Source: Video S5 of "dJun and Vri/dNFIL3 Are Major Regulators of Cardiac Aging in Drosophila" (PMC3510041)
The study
The authors compare gene expression in young and aging fly hearts, then change candidate genes or give drugs in adult flies and measure heart beating in intact animals at several ages.

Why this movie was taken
It is one of a set of example heartbeat recordings, here from a 60-day-old male overexpressing Catalase, an enzyme that detoxifies hydrogen peroxide. Genotype: w/Y; UAS-mitoGFP/UAS-Catalase; the caption omits the driver, but the matching figure gives Hand-GS/+, a heart-specific GeneSwitch driver switched on by RU486 in the food (100 µg/ml) during adulthood. The grey signal is GFP targeted to mitochondria, expressed in the heart and filmed through the cuticle of an anaesthetised fly held by its wings, under a fluorescence stereomicroscope. Single panel, 80 by 50 pixels, no clock or scale bar. The methods give 1000 frames at 32 frames/s and the caption gives a movie speed of 10 fps.

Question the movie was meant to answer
How does the heart beat, in rate, regularity and diameter, in a 60-day-old fly overexpressing Catalase in the heart?

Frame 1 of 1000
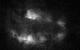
The fly heart is a muscular tube under the dorsal cuticle of the abdomen, its wall built from paired cardiomyocytes around a lumen of hemolymph. In flies generally, the beat is myogenic: pacemaker activity triggers calcium entry and release, the mainly circular myofibrils shorten and squeeze the lumen, then relaxation lets hemolymph back in through valved ostia. This constant work depends on densely packed mitochondria, which also produce superoxide that is converted to hydrogen peroxide. Known work links fly heart aging to slower, less regular beating; here Catalase, probably driven by Hand-GeneSwitch with RU486, should remove peroxide from the cardiomyocytes, and the test is how a 60-day-old heart then beats.

The heart now appears open, probably in or near diastole: the two mitoGFP-bearing walls lie well apart around a dark lumen, converging toward one end, which fits the tapering conical chamber of the anterior abdomen. A single frame cannot establish phase, because the fully contracted width is still unknown. MitoGFP is patchy along both walls, which could reflect uneven mitochondrial content or reporter expression, but cuticle pigment and focus could do the same, so it is not evidence of mitochondrial damage. The signal reports wall position, not peroxide or Catalase activity.

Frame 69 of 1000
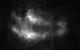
The cardiomyocytes contract and relax about thirteen times, so the 60-day-old heart is beating fast with a substantial stroke. In each full squeeze both mitoGFP-bearing walls move inward until their brightest patches sit at about half their open separation or slightly less, then spring back to nearly the starting width. This supports the earlier reading of near-diastole and suggests that the heart relaxes well rather than staying partly contracted. Contractions come 4 to 8 frames apart, often as short runs of quick beats followed by a slightly longer open phase.

The chamber does not close all at once. More than once the tapering end has already narrowed while the wide region is still nearly open, and in one beat its paired signals nearly merge with the wide region only partway in. This fits excitation and circular shortening that start at the tapering end in this stretch.

The heart was wide open just before and is now narrowed, so it is in a new contraction. The walls brighten as they close, probably because shortening gathers mitochondria into thicker walls or better focus, not because more GFP is made. Uncertain frame timing rules out an absolute rate, and nothing here isolates Catalase's effect.

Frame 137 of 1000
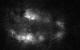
The heart goes through about eleven more contractions and refillings, and each time it returns to nearly the same open width, so the muscle is neither dilating nor getting stuck partly contracted. Most squeezes bring the mitoGFP-bearing walls to about half their open separation, and no contraction outlasts one or two sampled moments.

The order of closing changes. Early on, the tapering end still tends to lead. Later, the wide region is tightly drawn in while the tapering end stays half open, and in one beat the wide region contracts first with the tapering end open, then the tapering end narrows as the wide region reopens. Once, just before a squeeze, the tapering end also swells beyond its usual open width, probably because hemolymph is pushed into it by the starting squeeze. Excitation therefore probably now enters from the wide end and still spreads along the tube, presumably through gap junctions. A reversal of beat direction, known in flies, would explain the switch.

In contraction, mitoGFP haze also fills part of the lumen toward the wider end, probably because the roof and floor of the tube thicken as circular myofibrils shorten. The heart is now refilling after a squeeze. Absolute rate and Catalase's contribution stay unresolved.

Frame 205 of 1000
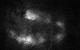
The heart finishes refilling and then contracts about twelve times, ending freshly reopened. The mitoGFP-bearing walls first move slightly farther apart, so the previous state was late filling. Most squeezes then bring the walls to about half their open separation; a few reach only about two-thirds, probably strokes caught partway, so they do not show weaker beats. No open phase lasts more than a few sampled moments, so the heart is not resting in a long diastole.

The leading end switches within this stretch. At first the wide region begins to draw in while the tapering end bulges, as if hemolymph were being pushed into it. Later, the tapering end nearly closes with the wide region only partway in, and it reopens while the wide region is still narrowed. By the end, the wide region closes with the tapering end still half open. This fits beats that travel one way, then the other.

The bright patches on one wall also shift slightly toward the tapering end during contraction, while those on the other wall hardly do. The cardiomyocytes may pull unevenly lengthwise, or the ventral longitudinal muscle may tug the tube. Refilling remains reproducible at 60 days, and any Catalase benefit remains unproven.

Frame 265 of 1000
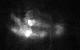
The heart contracts about nine times, refilling between beats, and ends near peak contraction. The hardest squeezes close the bright mitoGFP-bearing walls to a little under half their open separation, which supports the view that shallower narrowings are strokes caught partway. Such repeated depth and full reopening suggest that calcium release and removal still work consistently at 60 days.

Most beats here are led by the wide region. It is drawn in while the paired signals at the tapering end are still apart; in one beat the tapering end then nearly closes as the wide region relaxes, and before another squeeze the tapering end swells as the wide region starts to close. This is the order expected of a wave entering from the wide end. One slower beat seems to run the other way: the tapering end narrows first and is reopening when the wide region reaches its narrowest.

Before the last squeeze the heart stays fully open for four sampled moments in a row, a slightly longer diastole. The wide region reaches its widest just as the tapering end begins to narrow, so this final beat probably starts at the tapering end. Absolute rate and Catalase's effect cannot be read from this.

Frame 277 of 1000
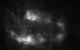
The heart relaxes fully from its squeeze, then narrows and refills twice more in quick succession, ending wide open. From peak contraction, the mitoGFP-bearing walls roughly double their separation within two frames. So the cardiomyocytes release tension quickly, probably because calcium is cleared from the cytosol fast enough for the stretched suspension of the heart to pull the tube open.

The next two narrowings bring the wide region in by about a fifth and then by over a third, while the tapering end nearly closes each time. This repeated mismatch, with the tapering end ahead, is the opposite of most beats just before, where the wide region led. It fits a wave that now starts at the tapering end, although that end staying contracted longer would look similar. The shallow narrowings could be strokes caught partway, so they do not show weakening.

The two narrowings lie only four frames apart, and the walls do not regain their full width between them. Quick beats therefore leave less time for filling. Uncertain frame timing still prevents an absolute rate, and nothing here can be credited to Catalase.

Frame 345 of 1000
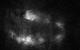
The heart beats about eleven times, refilling after each squeeze, so its cardiomyocytes still return to the same relaxed length. In the first beats the tapering end leads: it nearly closes while the wide region is only partly narrowed, and once it narrows with the wide region still almost fully open. At that moment the bright mitoGFP patch on one wall pulls apart, its portion nearer the tapering end moving inward while the farther portion hardly moves. This gradient within one wall fits a contraction that has reached the tapering side first, or perhaps a weak beat that fades before crossing the chamber.

Then the order reverses. The wide region closes to about half its open width with the tapering end still partly open, and before several squeezes the tapering end swells beyond its usual open width, as if the wide region were pushing hemolymph into it. During these squeezes mitoGFP haze again crowds the lumen toward the wide end.

The last beat is a strong contraction just before the present moment, and the heart has now sprung open again. It is therefore beating steadily, with no arrest, and the change in leading end fits a reversal of beat direction. Catalase's effect cannot be separated here.

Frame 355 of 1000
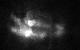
The heart contracts deeply, refills and contracts again, keeping up the quick beating. The mitoGFP-bearing walls close to just over half their open separation, spring most of the way open by the next sampled moment, widen fully, then close to about two-fifths. Relaxation therefore remains fast, and each squeeze again follows near-complete refilling.

The first squeeze draws the wide region in while the tapering end stays partly open, and as the wide region reopens the tapering end is still partly narrowed. The tapering end thus recovers no earlier than the wide region, which fits a beat led by the wide end, as in the beats just before. The second squeeze differs. As the wide region reaches its widest, the tapering end has already begun to narrow, and then both regions close together with the paired tapering signals nearly merged. This beat probably starts at the tapering end, so the leading end may be switching again.

Both times, mitoGFP haze with oblique streaks spans the wide end, probably from mitochondria lined up between shortening myofibrils in the roof or floor. Absolute rate and Catalase's effect remain unresolved.

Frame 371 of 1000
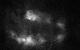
The heart refills after its deep squeeze, beats three more times in a quick, even run, and ends wide open, so the cardiomyocytes still pair forceful contraction with prompt relaxation. The squeezes come only four frames apart. Each brings the mitoGFP-bearing walls to about half their open separation or slightly less, with the tapering end almost merged, so both regions are fully contracted together.

Between these quick beats the walls reach only about nine-tenths of the width they attain now. The last interval before the present moment is slightly longer, and the walls widen further. This looks like two-stage refilling: quick recoil as cross-bridges detach, probably aided by the stretched suspension, then slower filling as hemolymph enters. A fast run cuts off the second stage, so rate itself limits how full the heart gets.

The two regions close and reopen nearly in step, so the direction of the wave cannot be read from these beats. The run is regular, but three beats say little about overall rhythm, and Catalase's effect remains unresolved.

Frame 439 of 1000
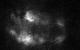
The heart contracts about twelve times and refills after every squeeze, so no contraction is held. The mitoGFP-bearing walls close to about half their open separation in most beats, a little less in a few, and are open again within a sampled moment or two. Prolonged contractions are known in old flies, but here calcium removal seems quick in each beat.

The leading end changes midway. In the first beats the tapering end tends to lead: in one it is almost closed while the wide region is still narrowing, then it reopens first. These beats are quick, often four frames apart. Later the wide region is tightly drawn in while the tapering end stays partly open, and before the last strong squeeze the tapering end swells. These beats are slower but very even, about six frames apart for several in a row. A switch of lead together with a change of pace fits a reversal of beat direction between two pacing sites, probably one near each end.

Now the tapering end is stretched beyond its usual open width while haze gathers at the wide end and the walls there have moved slightly inward. The wide region is probably starting to contract and pushing hemolymph toward the tapering end. Catalase's effect cannot be isolated.

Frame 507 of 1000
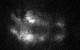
The wide region completes the squeeze it was starting, which supports the reading that the tapering end had been swollen by hemolymph pushed out ahead of the contraction. About a dozen further beats follow, each refilled, and the heart ends partway through another squeeze of its wide region.

In the first part the wide region leads. It is contracted while the tapering end is still partly or even largely open, and beats come about four to six frames apart. Then the tapering end takes over: it narrows by itself while the wide region is still fully open, and twice it nearly closes with the wide region only a quarter to a third narrowed. One of these squeezes stays shallow and quickly gives way to another, so the changeover is the least even stretch here. Afterwards several quick beats close both regions together.

Now the wide region is about a third narrowed, with streaked haze across it, yet the tapering end is open. Both were open a moment earlier, so the wide region is probably contracting first again. The alternation fits beats that reverse direction rather than one fixed wave, although excitation itself is not visible and Catalase's effect cannot be isolated.

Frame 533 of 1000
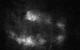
The wide region relaxes from its partial squeeze just as the tapering end narrows, so that beat ran from the wide end to the tapering end. The wave had not already passed the tapering end. The chamber then refills, and about three more strong contractions follow, each bringing the mitoGFP-bearing walls to about half their open separation with full reopening after it. The heart is now open.

The lead changes again within these few beats. Before the second strong squeeze, the tapering end has narrowed while the wide region reaches its widest, and then both close together. This is the mirror image of the tapering end swelling when the wide region leads: whichever end contracts first probably pushes hemolymph into the other and stretches it. It supports early activation at the tapering end in that beat.

Beats lie six to eight frames apart, and in every one the walls are open again by the next sampled moment. Such rapid recovery shows no persistent slowing of relaxation. Absolute rate remains uncertain, and Catalase's effect cannot be isolated.

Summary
The fly heart pumps by shortening circular myofibrils around a hemolymph-filled lumen, then recoiling as calcium is cleared and the suspension pulls the tube open. Here mitoGFP marks the cardiomyocyte walls. The heart beats without a break from frame 1 to the end: about 170 contractions are resolved in 1000 frames, most of them 4 to 8 frames apart. Typical squeezes bring the wall patches to about half their open separation (deepest about two-fifths, frame 355), and the separation roughly doubles within two frames afterwards (265–267). Open and contracted widths stay the same from the first fifth of the movie to the last, so no lasting dilation or contracture develops. No contraction is held: the contracted moments between 371 and 439 are separate beats. The longest fully open phase is brief (257–263). The two ends close out of step, and the leading end alternates in bouts: the tapering end leads in much of 1–80, 265–300, 353–395 and 473–493, and the wide region in much of 85–135, 189–263, 303–349 and 401–470.

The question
The movie shows a fast, fairly regular 60-day-old heart. Beat intervals average 5.8 frames with a spread of about 30%, and there is no arrest. If the file keeps the 32 frames/s of the methods, this is about 5.5 beats per second; absolute rate stays conditional on that, and very fast beats could fall between the sampled frames. Narrowing of about 52% describes wall-patch separation, not calibrated lumen diameter. The companion recordings give a useful contrast over the same number of frames. The 60-day control shows about 105 contractions, with irregular intervals and one open pause of nearly 40 frames. The 60-day Catalase knockdown shows about 55, with long open phases. The 10-day control shows roughly 130–180 in a noisier recording. The Catalase heart thus resembles the young heart more than the age-matched control, which fits a protective effect. But each movie is one fly and peroxide is not measured, so this is an example and not proof.

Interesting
1. The leading end switches in bouts, and whichever end contracts first seems to stretch the other (tapering end swollen at 141 and 439, wide region widest at 263 and 521). Quick four-frame intervals are commoner when the tapering end leads. This fits reversal of beat direction with two pacing sites. Alternation: fairly sure; cause: moderate. In mosquitoes, the heart alternates between anterograde and retrograde waves (PMC2944847). Test with calcium imaging along the tube, and by silencing cardiac innervation or knocking down gap-junction innexins.

2. Refilling has two stages: the walls regain about nine-tenths of their open width within two frames, then widen slowly if the next beat is late (355–371). Quick beats cut off the second stage. This could separate cross-bridge detachment and suspension recoil from hemolymph inflow. Pattern: fairly sure; cause: low confidence. Test with faster recording, then cut suspending alary muscles or change hemolymph volume.

3. MitoGFP patches persist throughout and move with the walls, which weakens my earlier cuticle-pigment explanation. Mitochondria or reporter expression may be uneven between cardiomyocytes. Moderate confidence that the patches belong to the heart; low confidence in their cause. Test by dissecting hearts and comparing mitoGFP with an endogenous mitochondrial protein and a cytosolic reporter, in young and old flies.

